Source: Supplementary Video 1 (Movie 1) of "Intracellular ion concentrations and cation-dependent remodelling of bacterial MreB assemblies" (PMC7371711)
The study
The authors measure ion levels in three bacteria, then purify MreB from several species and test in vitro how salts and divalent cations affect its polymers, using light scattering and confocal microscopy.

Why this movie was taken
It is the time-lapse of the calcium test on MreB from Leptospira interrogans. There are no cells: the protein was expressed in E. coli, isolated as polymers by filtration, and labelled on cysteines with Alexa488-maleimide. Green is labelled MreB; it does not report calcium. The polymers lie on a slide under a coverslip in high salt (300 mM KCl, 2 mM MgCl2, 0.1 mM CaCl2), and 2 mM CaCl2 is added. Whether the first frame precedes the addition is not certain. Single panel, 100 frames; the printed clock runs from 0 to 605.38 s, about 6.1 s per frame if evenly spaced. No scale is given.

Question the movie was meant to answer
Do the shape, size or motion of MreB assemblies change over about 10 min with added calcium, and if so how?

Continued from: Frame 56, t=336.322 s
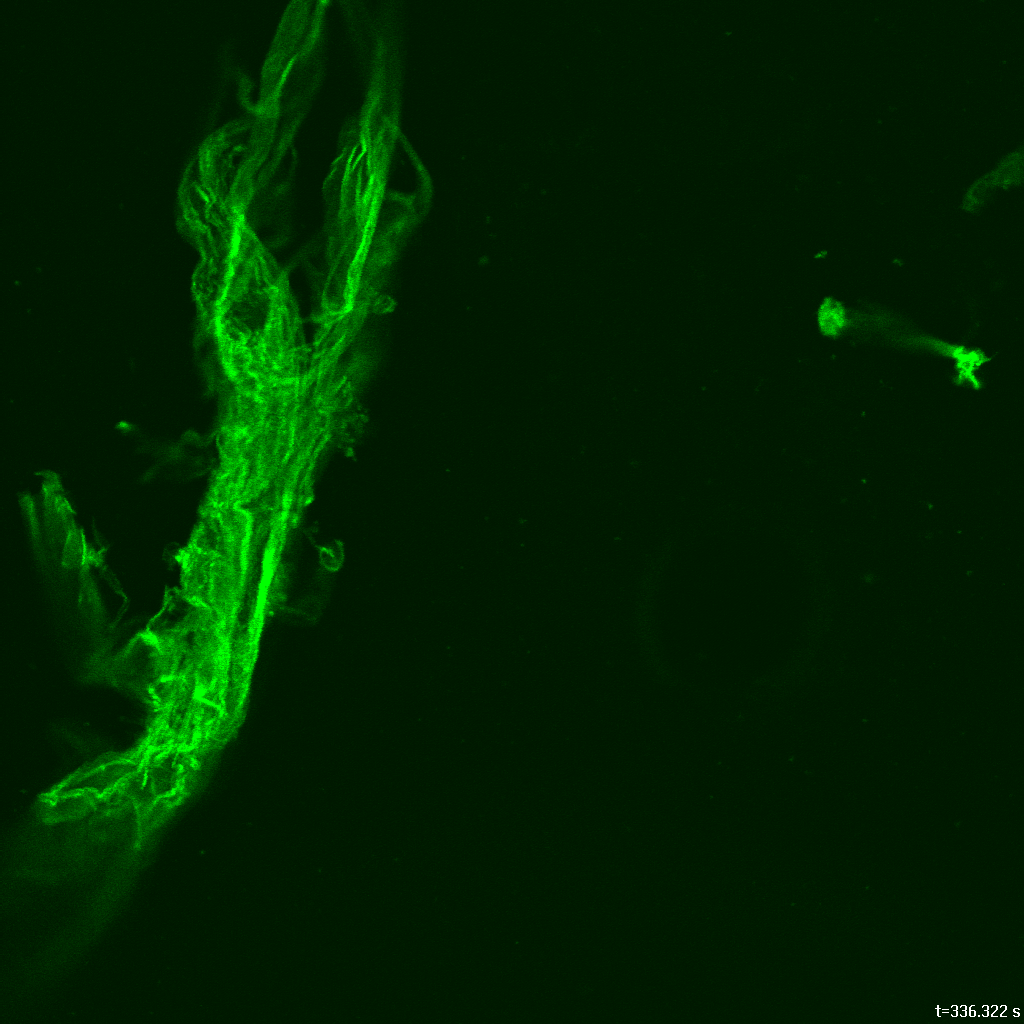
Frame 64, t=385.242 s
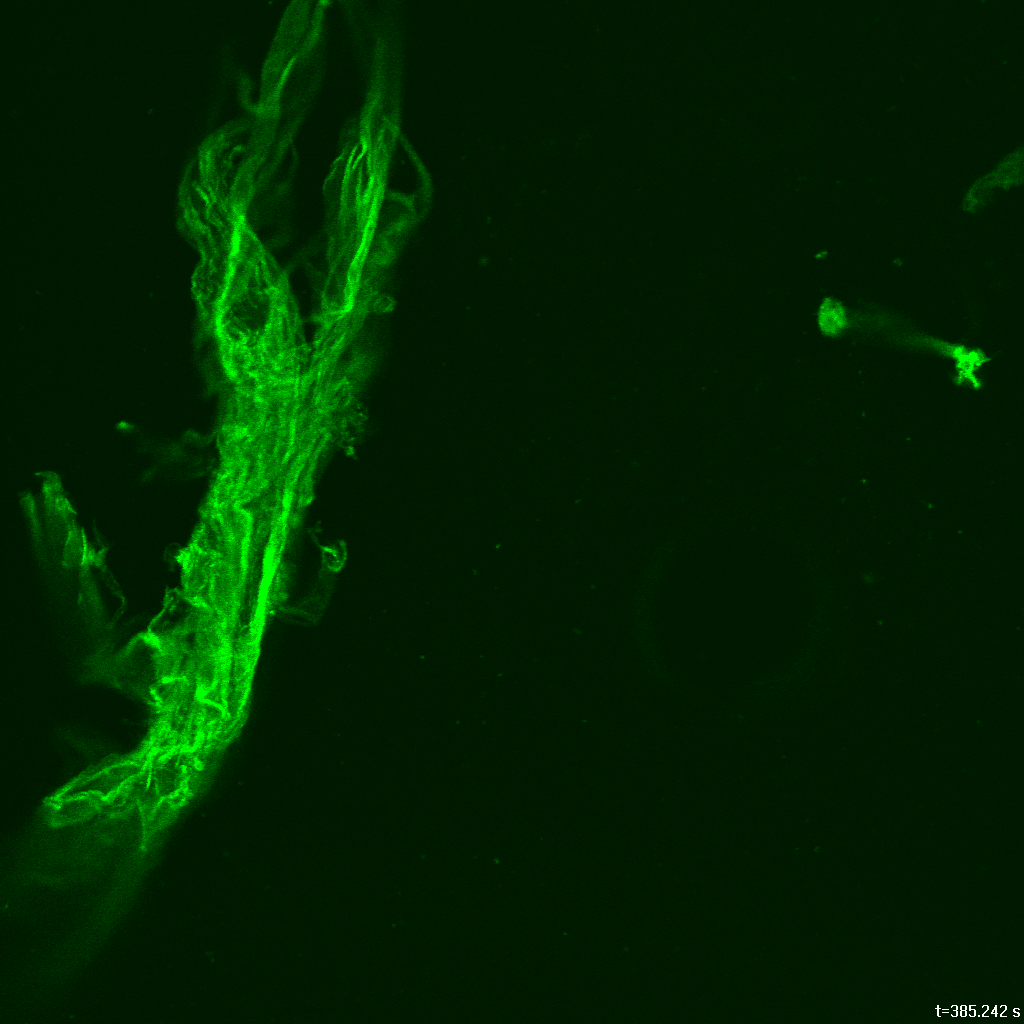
The MreB cable stays locked in its bent position for about 49 s, whereas after the similar swing at 293 s it sprang back within one frame. Either the pull is now sustained or the displaced strands have caught on the glass or on one another. The rolled flank bundle, knot, flank curl, side arm and slack tether all keep their places. Only the tail's folded tip creeps slightly away from the arm's side, almost all of it within the first 6 s, so any relaxation is brief and small and then stops.

The earlier rapid recoil therefore does not show that every pull is brief; a bent state can also be held. Scattered specks come and go as dots, giving no sign of strong flow to supply a steady push, so a catch seems likelier, though this is a guess. The cable does not narrow, shorten or fray during the hold, so the held bend is not evidence of calcium-driven stiffening or packing.

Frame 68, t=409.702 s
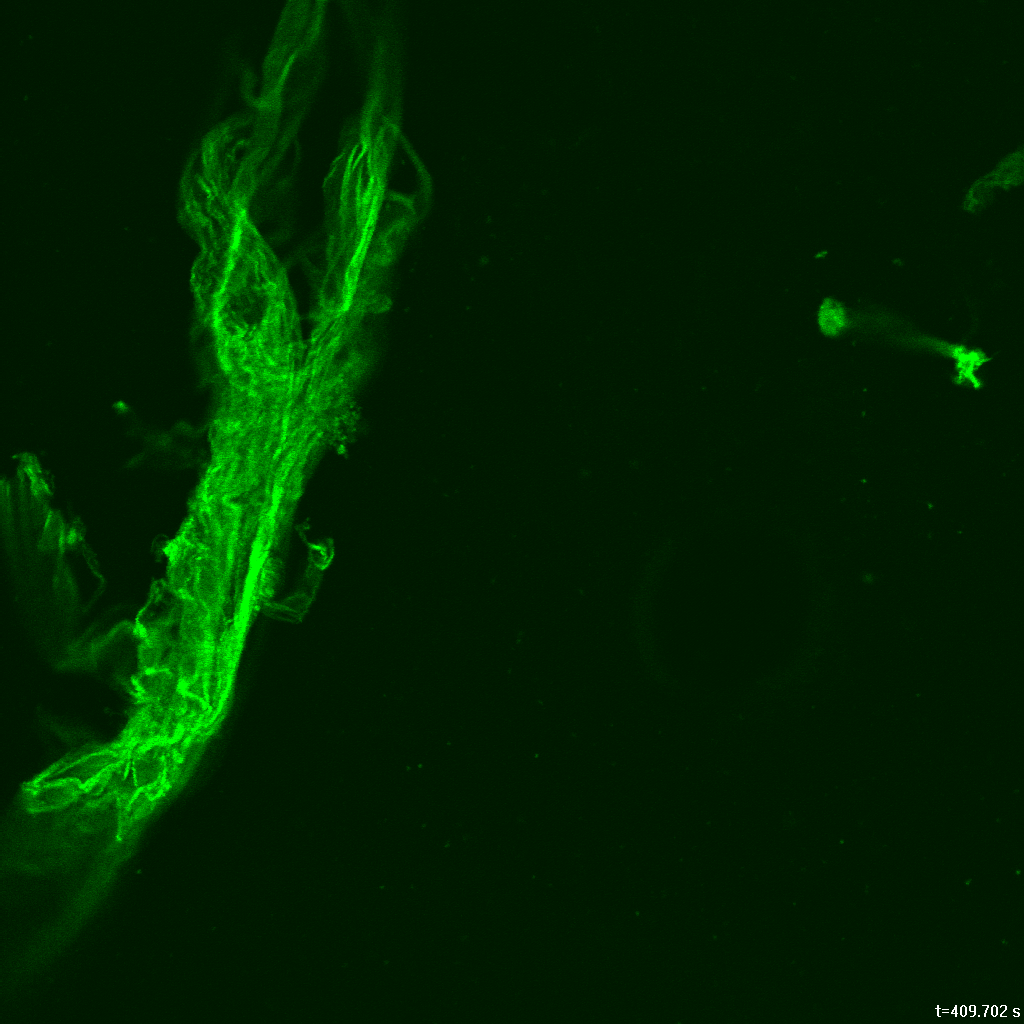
The held bend gives way, and the MreB cable is pulled still farther toward the side arm's side. It moves in two successive steps over about 12 s, pauses for one frame, then swings partly back. Displacement again grows toward the tail while the upper trunk and separate assembly stay put. If a catch had simply released stored elastic stress, the cable should have sprung back first. Going farther out instead suggests a renewed or still-acting pull, which weakens my guess that a catch alone held the bend.

The side arm ends farther out and does not share the cable's return, so the gap reopens and the tether is drawn out. Drag or glass contact probably holds the arm, while the flexible link lets the two move differently. The strand joining the flank curl sharpens in the last frame, probably through a small tilt into focus. Folds and cable width persist, so calcium-driven packing or disassembly is still not shown.

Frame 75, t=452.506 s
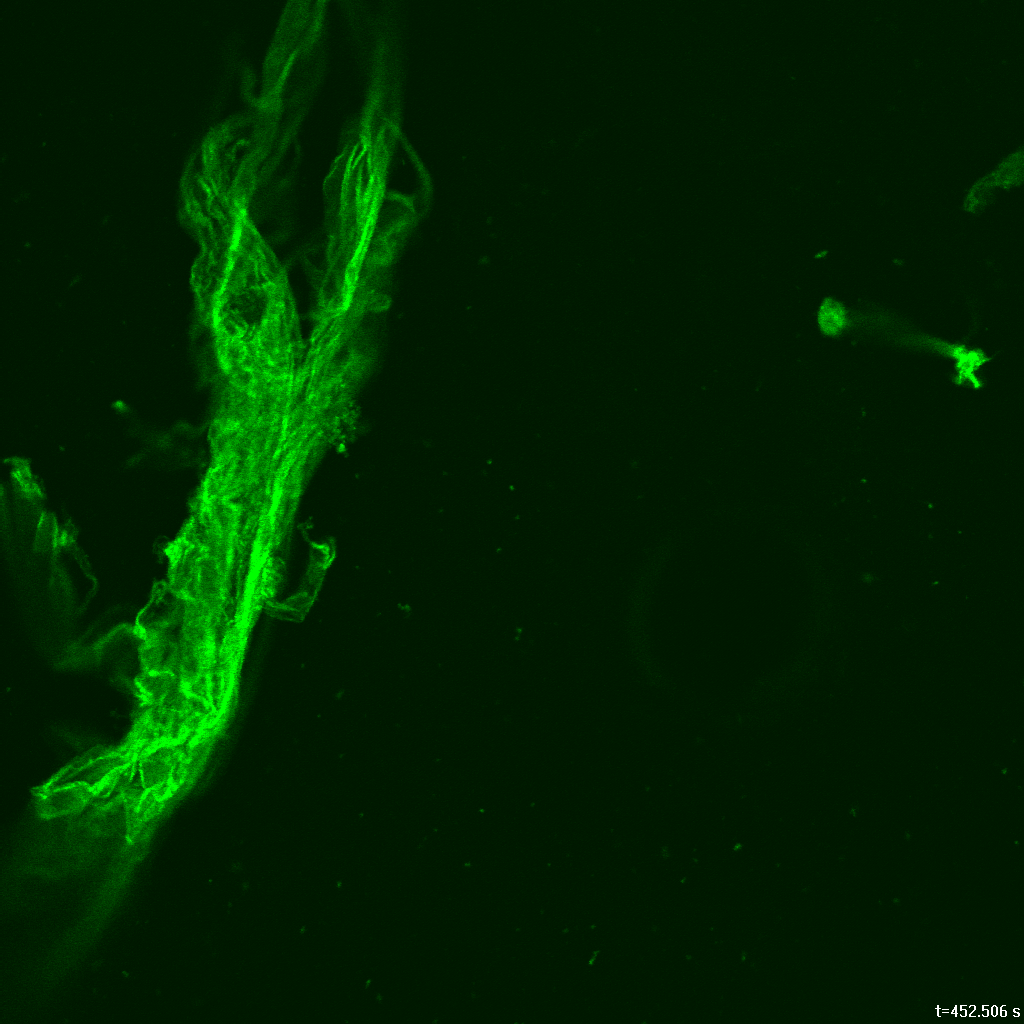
The MreB cable again holds its bent shape for about 43 s, with only a slow creep, mostly late in the interval. The tail's folded end edges back from the side arm's side while the upper trunk stays put, and the arm itself slips slightly outward, still linked by its drawn-out tether. The opposite directions suggest that arm and cable are held by different contacts or drag, with a viscoelastic bundle network slowly yielding between them.

Small labelled assemblies become more numerous in the surrounding liquid, and at 446 s a larger clump appears far from the cable and is gone by the next frame. Such brief passage means that liquid, or settling material, is moving. The tail's creep quickens in these same last frames, so gentle flow may be helping it along, though the timing alone does not prove this. No jolt accompanies the passage, so movement this gentle does not look sufficient for the earlier swings.

The new specks could be fragments shed by MreB bundles, but no strand here visibly breaks or thins; drift into focus from elsewhere is likelier. Calcium-driven packing or disassembly remains unshown.

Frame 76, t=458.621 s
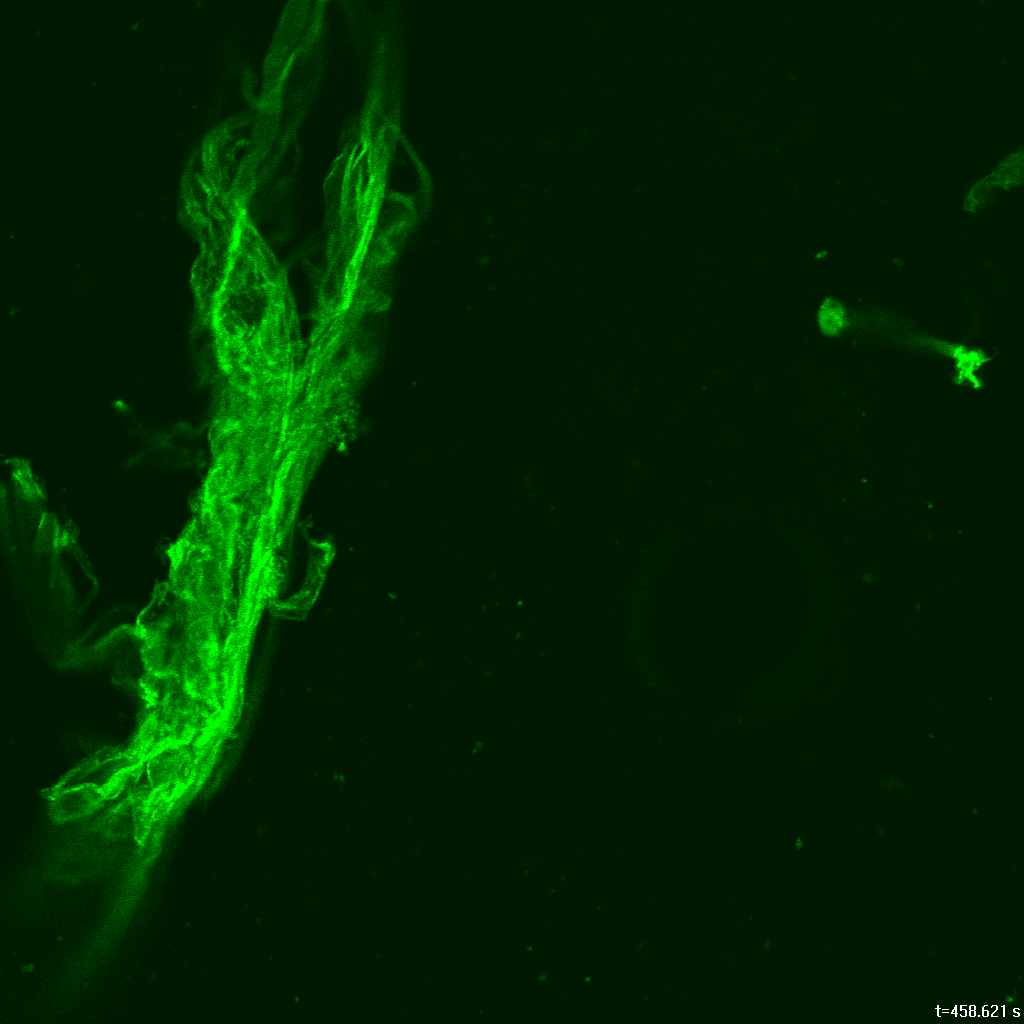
The MreB cable's slow return quickens into a small, smooth step away from the side arm's side, still as one joined body. The folded tail end and the pointed tip beside it move together by about the same amount. The bend above them shifts less, and the trunk, hollow ring and separate assembly stay put, so the cable again turns about its upper part. No scan break appears, so this is gentler than the jolts. The pull may be easing, or a glass contact holding the tail may be yielding; this frame cannot separate them.

The bright flank bundle loosens into several parallel strands, with fainter ones appearing outside it. That probably marks the start of the roll back that accompanied earlier returns, rather than bundles separating in calcium. The side arm scarcely follows, and its tether remains attached.

Many specks have changed place while a few persist, so most are probably drifting in the liquid rather than being shed by the cable.

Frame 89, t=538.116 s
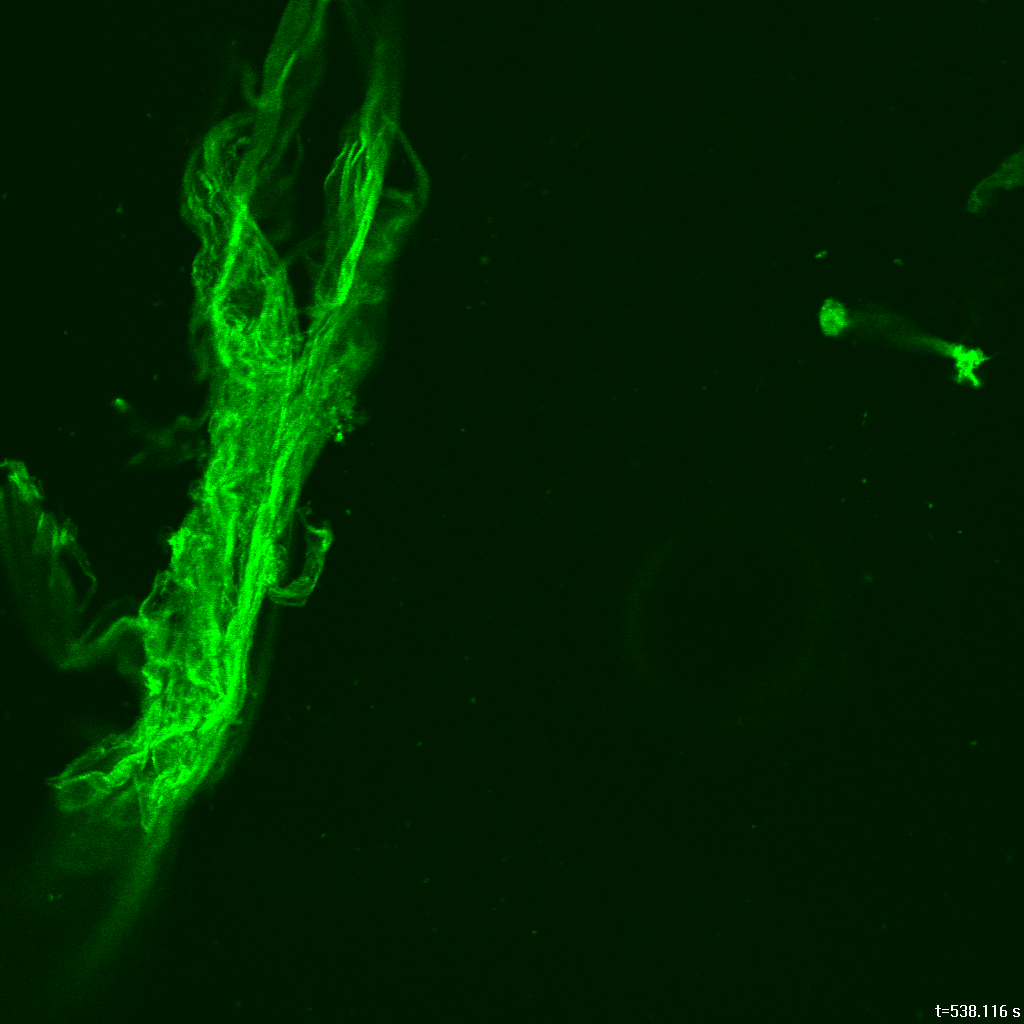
The MreB cable settles into a slow, smooth creep, but the direction is new: it slides mostly lengthwise toward the fork, with only a slight shift away from the side arm's side. The flank curl, the tether's attachment and the tail's folds all move up together, faster in the first 40 s. This time the upper part does not act as a fixed hinge: the hollow ring moves about half as far as the tail and the trunk beside the fork about a quarter, while the outer end of the frayed ribbon and the separate assembly stay put. The shift is thus taken up gradually along the cable, much of it above the ring, and the distance from ring to tail tip shortens by only about 1-2%. A stretched bundle network slowly recoiling as a pull eases would probably do this, as would slight bending or tilting out of the focal plane. Calcium-driven contraction cannot be excluded, but no matching narrowing or tighter strand spacing supports it.

The side arm's bend stays almost fixed, so glass contact or drag probably still holds it while the tether flexes. The bright flank bundle persists, so the roll back I expected has not followed. Surrounding specks become fewer without visible gain by the cable, which fits drift or settling out of focus better than shedding or capture.

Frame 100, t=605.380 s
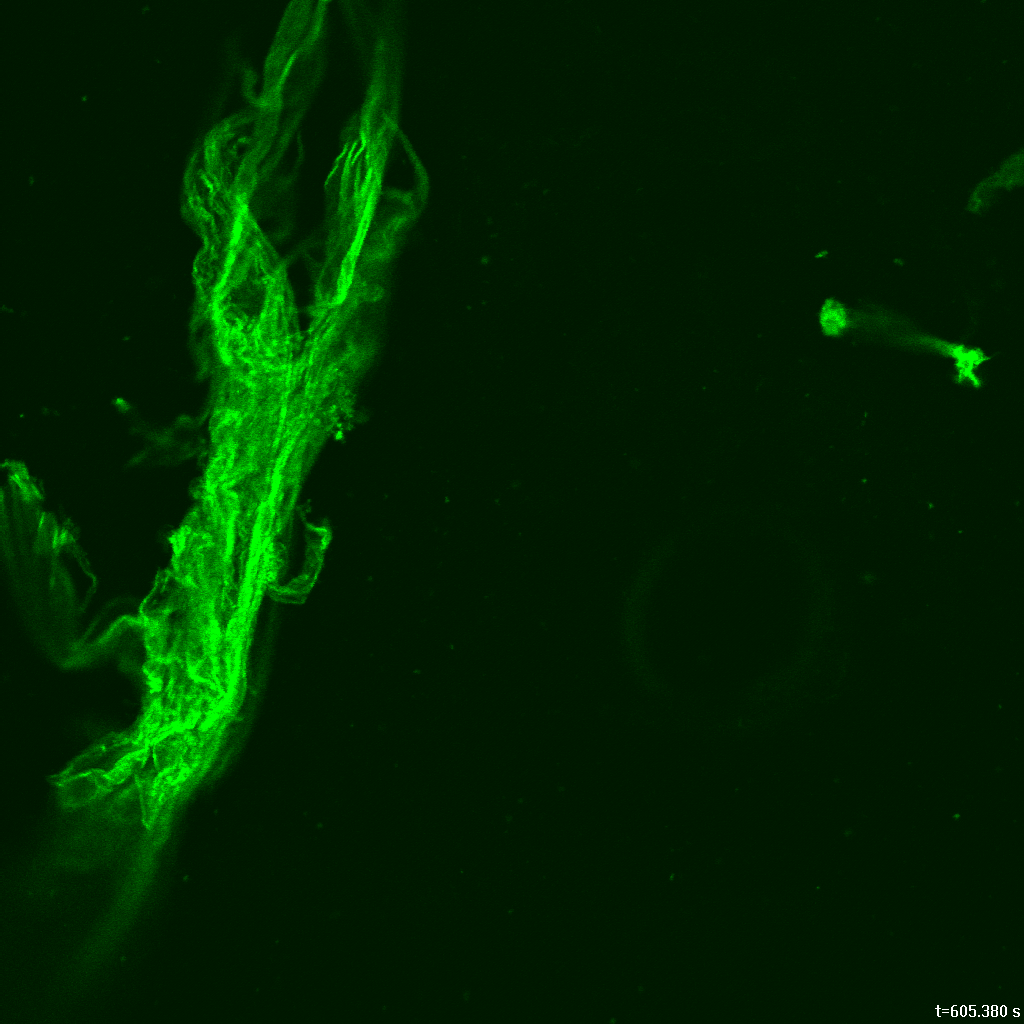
The MreB cable comes to rest and stays assembled through the last 67 s. Its lengthwise creep has all but stopped: the flank curl, tether, side arm and folded tail keep their places to within a very small shift, and no scan breaks appear. The stretched network has probably relaxed as far as its glass contacts and internal friction allow. A calcium-driven contraction would have to have stalled too, and the strands end no more tightly packed. Some specks stay fixed while others come and go as dots, so gentle drift continues without moving the cable.

Over ten minutes, the assembly swung, rolled and ended bent toward the side arm's side, but its bundles stayed joined, with no clear growth, dissolution or lasting compaction. The fixed separate assembly shows that the forces were local, but not whether flow, coverslip drag or calcium-induced stress supplied them. Without a calcium-free comparison, and with the first moments of calcium exposure possibly missed, this movie alone cannot assign the motion to calcium.

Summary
Purified Leptospira MreB has assembled here into a branched cable of many joined bundles or folded sheets, without membrane, wall enzymes or partner proteins. It behaves as a flexible, probably viscoelastic body, held near its upper trunk and freer toward its tail. It lurched at 18–37 s, then mostly rested until 122 s, apart from a brief kick near 80 s and a small step at 92 s. Around 128–159 s it jolted repeatedly toward the side arm's side, with part of one swing recoiling. A brief kick near 196 s reversed within 6 s. After rest to 287 s, it swung out at 293 s and sprang back by 300 s. At 336 s it bent again and held that shape, then moved farther out by about 410 s. From about 450 to 538 s it crept partly back, first sideways, then lengthwise toward the fork, and it was nearly still by 605 s. Strands blurred and reappeared as the cable probably rolled or tilted, while the small separate assembly kept its place and shape. Local flow, coverslip drag or internal stress could have supplied the force.

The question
The movie answers this partly. The cable's shape and position clearly change: compare 0, 134.5, 287, 385 and 605 s. It moves in sudden jolts (frames at 128, 147, 153, 293 and 336 s), separated by rests and slow creep. The authors describe large assemblies that appeared to shorten and become less flexible after ten minutes. The frames support that reading only weakly. Recognisable points along the upper cable end within about 4% of their starting distances, and the late creep shortens the lower cable by about 1–2%. The lower cable looks roughly a tenth slimmer from 336 s on, but the same slimming at 293 s reversed within one frame, so rolling probably explains it. It does become still at the end, but it also lay almost still from 159 to 287 s, apart from one kick, and then swung again; without a known force, stillness does not measure stiffness. There is no clear growth or dissolution. The movie cannot say whether calcium causes the motion, because it has no calcium-free addition control, its first frame may follow the addition, and mechanical disturbance explains much of what is seen. Calcium effects within bundles would be too fine to resolve.

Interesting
1. The bundles stay joined through repeated large swings, so MreB's own contacts, perhaps with ions bridging them, may hold the network without partner proteins. The authors' companion reconstruction after the calcium chelator EGTA shows a thin, crumpled sheet instead of a cable, which fits a role for calcium, although it is a different assembly and shows no change over time. I am confident of the persistence but not of its cause. Controlled flow over one assembly, with different salts or a chelator, would test it.

2. The cable sprang back quickly after 293 s but stayed bent after 336 s, then crept, sliding lengthwise and shortening by about 1–2% between 465 and 538 s. This could reflect strand sliding, slipping glass contacts, tilt or, less likely, contraction. I am confident of the creep and unsure of its source. Known pulls on cables held by beads, on passivated glass with three-dimensional imaging, would separate these.

3. The frayed ribbon ends closer to the upper trunk than it began, narrowing the fork. Lever rotation probably explains this, because most of the narrowing comes with the sudden swings, but lateral attraction between bundles in calcium is possible. I am confident of the narrowing and unsure of its cause. Matched buffer and calcium additions to anchored branched cables would test it.

